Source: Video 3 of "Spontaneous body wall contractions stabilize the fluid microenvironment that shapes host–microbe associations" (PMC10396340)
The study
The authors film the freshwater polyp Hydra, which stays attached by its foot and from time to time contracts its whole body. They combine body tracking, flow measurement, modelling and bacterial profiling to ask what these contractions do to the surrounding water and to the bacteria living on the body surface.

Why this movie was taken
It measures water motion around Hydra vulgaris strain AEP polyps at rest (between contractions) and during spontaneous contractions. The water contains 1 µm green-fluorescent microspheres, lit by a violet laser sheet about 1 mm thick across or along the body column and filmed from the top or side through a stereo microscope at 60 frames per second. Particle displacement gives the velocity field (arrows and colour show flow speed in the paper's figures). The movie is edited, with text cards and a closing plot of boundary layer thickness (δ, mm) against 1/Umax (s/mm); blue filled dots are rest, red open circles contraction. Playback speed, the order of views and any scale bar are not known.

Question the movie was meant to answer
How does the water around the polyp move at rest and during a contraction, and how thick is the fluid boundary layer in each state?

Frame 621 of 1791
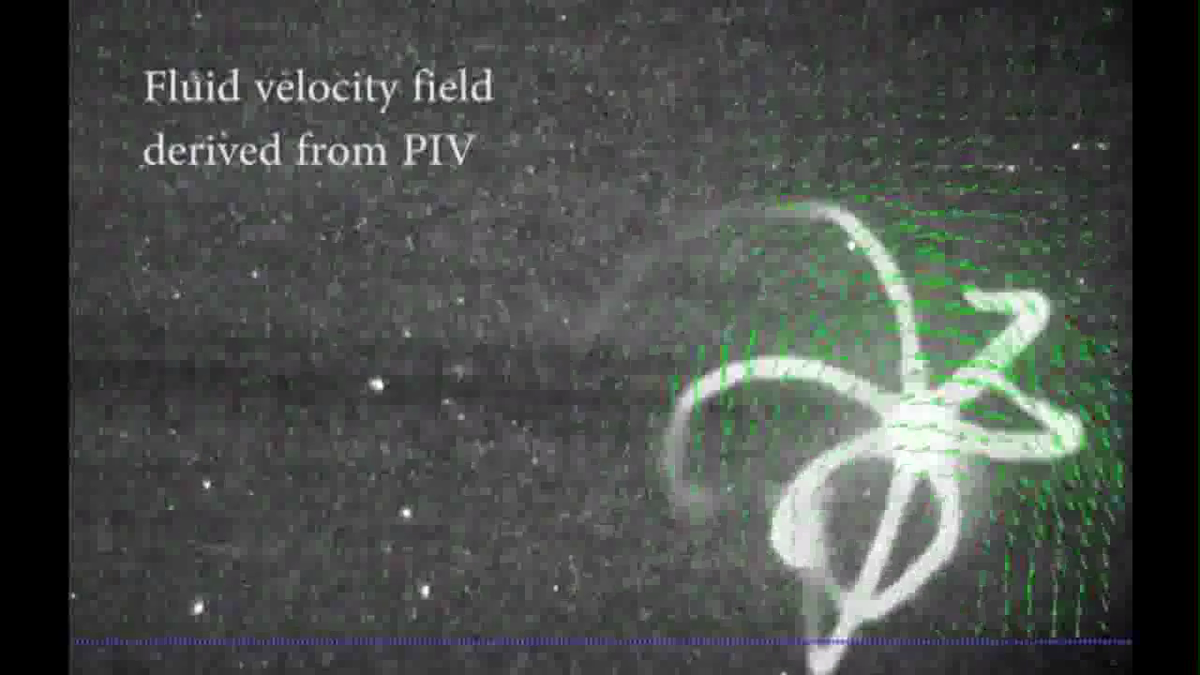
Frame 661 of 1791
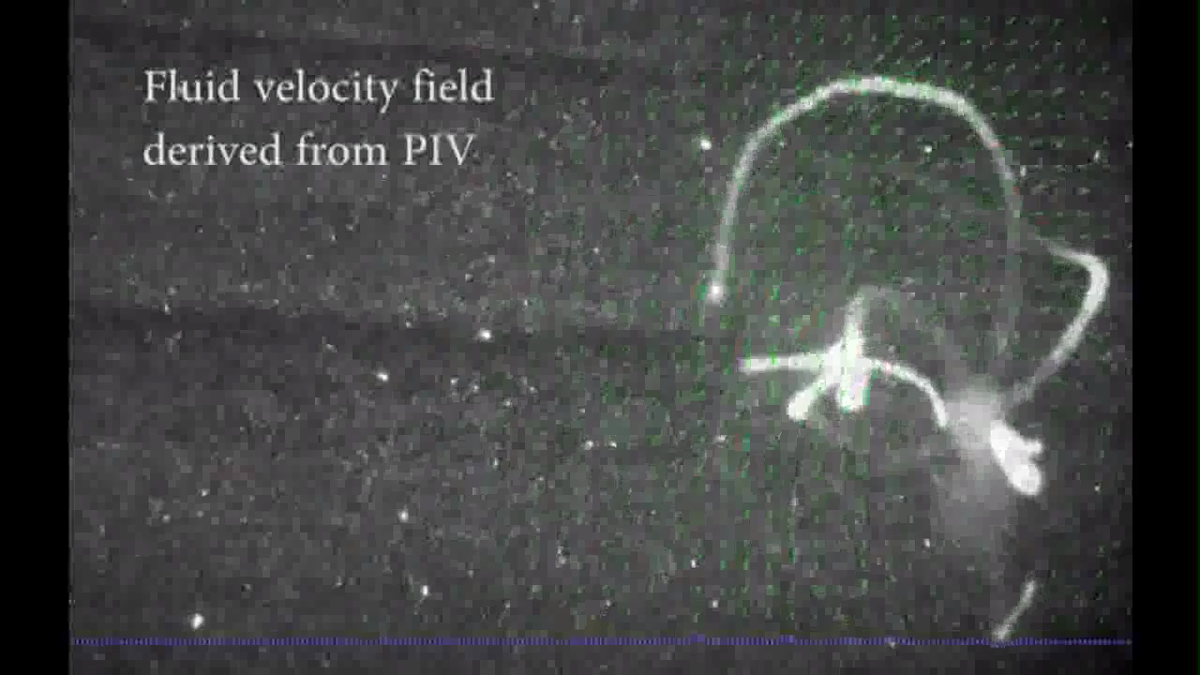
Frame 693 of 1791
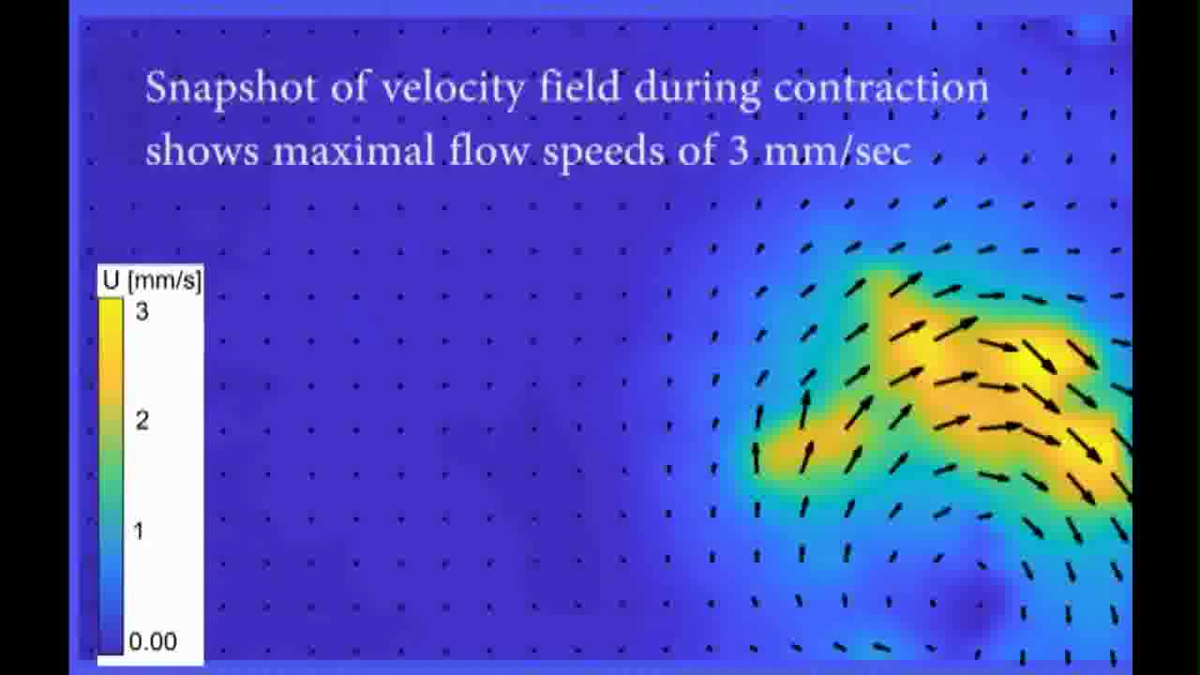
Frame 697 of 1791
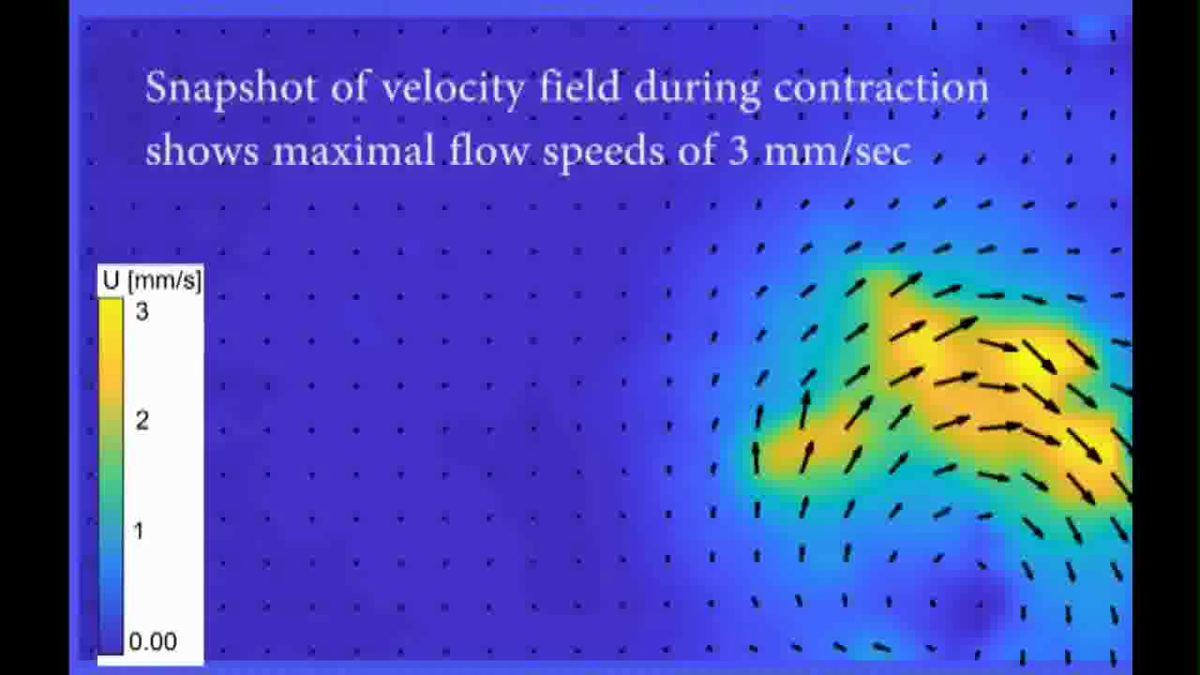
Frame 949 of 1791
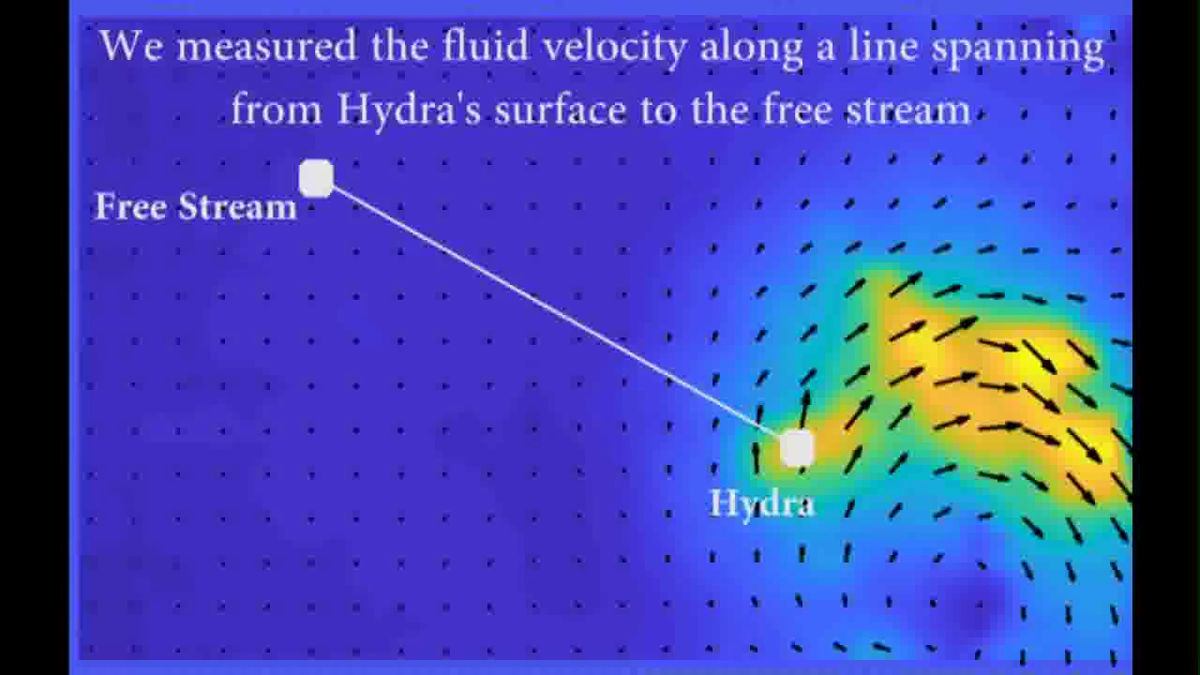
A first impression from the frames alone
The contraction profile probably starts on a moving tentacle cluster, not on the body wall. Seen: a knot of tentacles trails beside the hub and moves past it between frames 632 and 661. The smaller fast patch in the map, with vectors along that same path, lies between those two positions, and the 'Hydra' marker sits on this patch. Inference: the roughly 2 mm/s surface value and the 1.5 mm layer describe a tentacle bundle being towed. The first 0.2 mm of the profile falls more steeply than the rest, which could be tracked tissue blending into water. The bacteria of interest live on the glycocalyx of the whole body, so a layer around a tentacle bundle may not apply to the column.

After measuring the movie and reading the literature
Contraction flow profile starts beside a sweeping tentacle
In the one contraction map shown, the line used to illustrate how far water is dragged along during a Hydra contraction probably starts on or just beside a sweeping tentacle, nearly a millimetre from the centre of the head, rather than on the body wall.

The two tests that would settle this could not be run: the map over its exact raw frame, and velocimetry with the animal masked. What follows rests on one map of one contraction in one polyp.

When Hydra contracts and twists, its tentacles whip round the head. The movie measures how far this drags water, along a line from a marker called 'Hydra'. Is the marker on the body wall?

Probably not. Arrows left on the raw frames help to date the map: their density fits best at frame 619 (r = 0.79) and not from 634 on. There the hub centroid is about 0.9 mm from the marker. The marker lay on the base of a left arched tentacle at 616 (93% tissue) and just under that arch at 619. Figure 2F, in a similar pose, draws its line from the same arch.

Several measurements cut against a sharper claim. At 619 the marker box is only 4% tissue and becomes fully tissue only after a 40-pixel shift. Tissue flow fits equally well from 619 to 628. Arrow vectors on the left fit best at 646-652, when the first reader's trailing knot lies at the marker. I therefore claim 'on or beside a tentacle' (0.85), favour the left arch (0.7), and leave the knot 0.12.

Tissue seems not to have been excluded: red blocks mask the laser shadow, but in 29 of 29 kept frames at most 9 red pixels fall on the animal, while vectors cover it. Whether the roughly 2 mm/s start is tissue or entrained water is untested. The plotted curve's steep first 0.2 mm is absent from the map and from the paper's other contraction profile, so it is no evidence for blending.

Thickness depends on origin. The map decays to 10% at about 1.5 mm on the movie line, but at about 2.25-2.85 mm from three hub positions, the last touching the lowest rest point. A centroid is not a surface, and scale is taken from the plot, so these are upper values. The paper's conclusion is neither confirmed nor overturned.

The paper already holds most of this. It writes 'distance from head', uses tentacle size and speed for its Reynolds number, claims shedding mainly near the head, and plots slower flow toward the foot. Bacteria also live on tentacles, so a tentacle layer still matters to them. A coral study masked its polyps explicitly. What remains is a small methodological caveat, visible in the published figure, not new biology.

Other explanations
1) Trailing knot (first reader's version), 0.12. For: it covers the marker at 631-652 (79-95% tissue); left-part arrow vectors fit best at 646-652 (0.78). Against: arrow density r 0.37 at 631, about 0 or below from 634; the fast right-hand patch is not matched then (tissue-flow r 0.38 at 631, 0.13 or less after).
2) Hub edge or column wall, 0.1. For: labelled 'Hydra' and 'distance from head'; tentacle bases merge with the bright hub at 607-616. Against: hub centroid 0.7-0.9 mm away at 616-619. The column is hard to see in this top view, so the wall is not separately located.
3) Marker and line are schematic and the curve came from another line or frame, 0.25, compatible with the main reading of the picture. For: the plotted start is steeper than the map's; the Fig 2F line differs in start and slope; the 2F arrow at its drawn origin is blue, about 0.5 mm/s by eye, while supplement 5A starts near 2.2. Against: the map on the movie line gives about the plotted start and 1.5 mm, at a scale taken from that same plot.
4) The 1.5 mm thickness is itself made by tracked tissue, 0.1, untested. Against: the map declines over more than 1 mm beyond the marker; the line does cross the arch at 619, so tissue could contribute.

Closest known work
PMC10396340 (opened, source): same pose and field; Fig 2F shows the line leaving a tentacle and supplement 5B the slower flow toward the foot. Left as new: only the explicit statement that the drawn origin is tentacular, that no tissue mask is visible in the overlay, and that the thickness in this map depends on the origin.
PMC12377810 (opened): nearest other work. PIV on pulsating coral polyps, with the polyp masked 'to avoid erroneous vectors from high tissue reflectance'; different animal, does not test Hydra.
PMC9856110 (opened): light-sheet particle tracking around Hydra in microfluidics; the passages returned give no contraction boundary layer.
PMC7200650, PMC5200904 (not opened, search openings only): velocimetry near coral tissue and trout. No paper found re-examining this profile.

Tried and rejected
Arrow-direction correlation: all-map peak 628, left-part peak 646-652, median cosine 0.85-0.97 over 613-673; does not date the map and partly favours the knot. Tissue optical flow: broad peak 619-628. Wide shift and scale search: many fits hit search limits (60-100 px) and it does not separate 616-628. Steep first 0.2 mm as tissue blending: not reproduced in the map. Calibration from Fig 2E's bar: rejected, the bar is in another panel and would give a different scale if it applied to 2F, so all mm values here depend on the plotted axis. My earlier statement that a hub origin stays below every rest point was wrong: the 622 hub position gives about 2.85 mm. Videos 1 and 2 have no velocity field.

